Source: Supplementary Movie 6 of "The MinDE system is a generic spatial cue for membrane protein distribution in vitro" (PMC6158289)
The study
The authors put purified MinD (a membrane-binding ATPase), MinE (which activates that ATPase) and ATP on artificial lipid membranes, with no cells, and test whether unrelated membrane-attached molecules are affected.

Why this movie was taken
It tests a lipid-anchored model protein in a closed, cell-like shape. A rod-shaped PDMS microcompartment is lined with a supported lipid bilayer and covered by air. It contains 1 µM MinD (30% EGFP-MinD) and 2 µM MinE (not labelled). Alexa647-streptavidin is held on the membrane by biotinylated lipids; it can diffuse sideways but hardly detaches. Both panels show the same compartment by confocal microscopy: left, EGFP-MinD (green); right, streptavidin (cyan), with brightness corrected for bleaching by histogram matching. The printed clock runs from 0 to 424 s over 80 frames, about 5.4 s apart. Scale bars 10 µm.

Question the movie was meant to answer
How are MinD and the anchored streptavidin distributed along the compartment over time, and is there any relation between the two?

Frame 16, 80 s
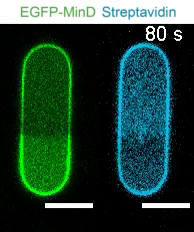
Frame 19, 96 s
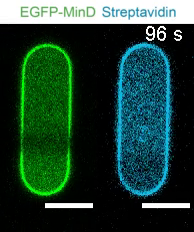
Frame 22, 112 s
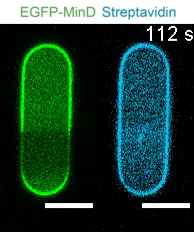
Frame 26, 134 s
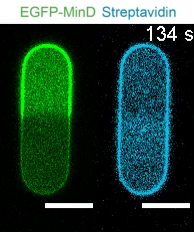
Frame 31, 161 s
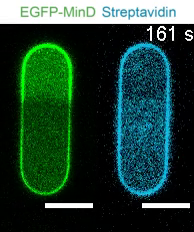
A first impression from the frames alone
New MinD zone stops where the old border stood at reseeding, leaving a bare strip that MinD does not re-enter. Seen by eye: at each handover the new zone fills almost in place up to about where the outgoing border stood when the opposite pole was reseeded (80 s against 96-112 s, 161 against 177-193 s, 242-247 against 263 s, 322 against 338-354 s). That edge then stays nearly still while the outgoing border moves away, so the gap widens to about 8 µm. Membrane vacated before reseeding refills, sometimes within about 20-30 s. Membrane vacated just after reseeding stays bare, and the new border next moves away from it. MinD borders in this rod therefore mostly retreat and hardly ever advance. Inference: the strip vacated during fast collapse may be refractory, for example through lingering membrane-bound MinE, so that the old zone's position is written into the new one. Alternatively, lumenal MinD may simply run short at that moment. The notes record single instances but do not draw out this rule.

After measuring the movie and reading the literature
New MinD zones fill in place, then shrink
In 11 of 11 handovers in two cell-shaped chambers, a new MinD patch appeared at nearly full length while the old patch was still shrinking, then shrank in turn, as expected for this oscillator; whether the old patch's border sets where the new one stops is hinted at in 10 handovers, broken in one, and not proven.

The causal claim, that the old MinD border fixes where the new zone stops, is not established: one of 11 handovers breaks it, and the tests that would decide it (labelled MinE, many rods, perturbed cycles) cannot be made from these files.

What was seen is clear. In Movie 6 (5 of 5 handovers) and Movie 7 (6 of 6), a new MinD zone does not grow out from its pole. It brightens over about half to 60% of the rod at once, its edge stalls for 11-27 s (Movie 6) or 46-68 s (Movie 7), then retreats, while the outgoing border runs on and a bare strip widens between them, in one example from about 4 to 9 µm. Edges advance by at most 0.2 µm in Movie 6, but by up to 1.6 µm in Movie 7.

Does the new edge follow the old one? In Movie 6 it stops 2.0 +/- 0.4 µm short, and the old border predicts it better than a single fixed extent in 4 of 5 handovers, though a fixed extent per pole does equally well. In Movie 7 all six together give no relation (r=-0.21; tracking better in 1 of 6). Without the first, made when membrane MinD was low, the relation returns (r=0.88, n=5), and pooled across both rods r is 0.89 (n=10) instead of -0.08 (n=11). That is a hint resting on a choice made after seeing the data.

Mechanism is untested. A fixed refractory time is contradicted: membrane inside the new edge refilled after 12-49 s, membrane just beyond stayed bare 59-132 s. Refractoriness of late-vacated membrane only, through leftover MinE, remains possible because MinE is unlabelled. Simple MinD shortage is unlikely: zones went on brightening during the stall in 11 of 11, though only slightly in some. Total membrane MinD stayed within about 1.2-fold in 9 of 11 handovers, fitting transfer from zone to zone, but not in two of Movie 7.

The ordinary oscillator covers what was seen: released MinD rebinds cooperatively at the other end and MinE strips the new zone from its midcell side. That sequence was described with labelled MinE in the same kind of compartment (PMC4215534); a model gives zone extent from MinD diffusion relative to cell length (PMC3854456); lingering MinE is in print and debated (PMC6803595; PMC5473585). The source paper's Fig. 4b,e kymographs show it without comment in the passages found. What is left as new is only the possible handover-by-handover memory in two rods.

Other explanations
1. Old border sets the new one (spatial memory), about 15%. For: M6 tracking better in 4 of 5; M7 in 4 of 5 after leaving out one. Against: with all M7 handovers, 1 of 6; a fixed extent per pole ties in M6. Slow drift of both edges together, and the fact that zones cannot overlap, would also give a correlation.

2. Strip refractory. Fixed-delay form, about 5%: contradicted, since membrane 2 µm inside the edge refilled after 12-49 s (8 scorable) while membrane 3 µm outside stayed bare 59-132 s (11 of 11). Form in which membrane vacated in fast late collapse carries more MinE, about 15%, may be the cause behind 1: not tested, MinE is unlabelled. Consistent: the outgoing border sped up after reseeding in 4 of 4 scorable M6 and 5 of 6 M7 handovers (lowest threshold).

3. MinD simply runs short, about 5%. Against: the zone's plateau kept rising while the edge stalled, in 11 of 11 (M6 by 5-24, M7 by 31-50 grey levels). For it: in M6 the rise was small in some (91 to 96). Local capture of free MinD by the growing zone is part of the preferred account; lumenal MinD was not measured.

4. Threshold or display artefact, <5%: wall and floor signals agree on the stall.

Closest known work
Nearest: PMC4215534 (opened). MinDE in cell-shaped compartments, profiles every 5 s: MinD falls at one pole as it rises at the other, then the trail of the new zone moves to its own pole; MinE peaks at the trail. Same sequence. Left over: any handover-by-handover link between old and new border, not in the passages read.

PMC5473585 (opened): lingering MinE preventing MinD reattachment at the same pole, discussed and judged at most a fine tuning; pole level, not strip level.

PMC6803595 (opened): review; MinE lingers after MinD leaves and directs MinD to the opposite pole; MinE dense at the rim of retreating zones.

PMC3854456 (opened): model; extent of the new zone depends on MinD diffusion length over cell length, and MinE at its midcell side drives it back.

PMC8155659 (opened): standing waves on flat membranes with a MinD mutant; switch-like zones. PMC5217063 (opened): confined chambers; role of persistent MinE unclear. PMC126078: not available; its title concerns midcell arrest of MinD zone growth by the MinE ring.

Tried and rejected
A first pass with fixed thresholds mixed brightness drift with position; replaced by brightness-relative edges. My earlier statement that a fixed extent predicts Movie 6 nearly as well was wrong for a single extent (0.78 against 0.46 µm) and holds only for one extent per pole (0.47 µm). My earlier "more than tripled while the edge stood still" covered the retreat as well; it is narrowed to the plateau rises of a check. The fixed-delay test does not reach the reader's version, where only late-vacated membrane is refractory, so the verdict is changed to cannot tell. Axes of the a check kymograph were mislabelled (time is vertical). Raster skew, at most one frame, was not corrected.

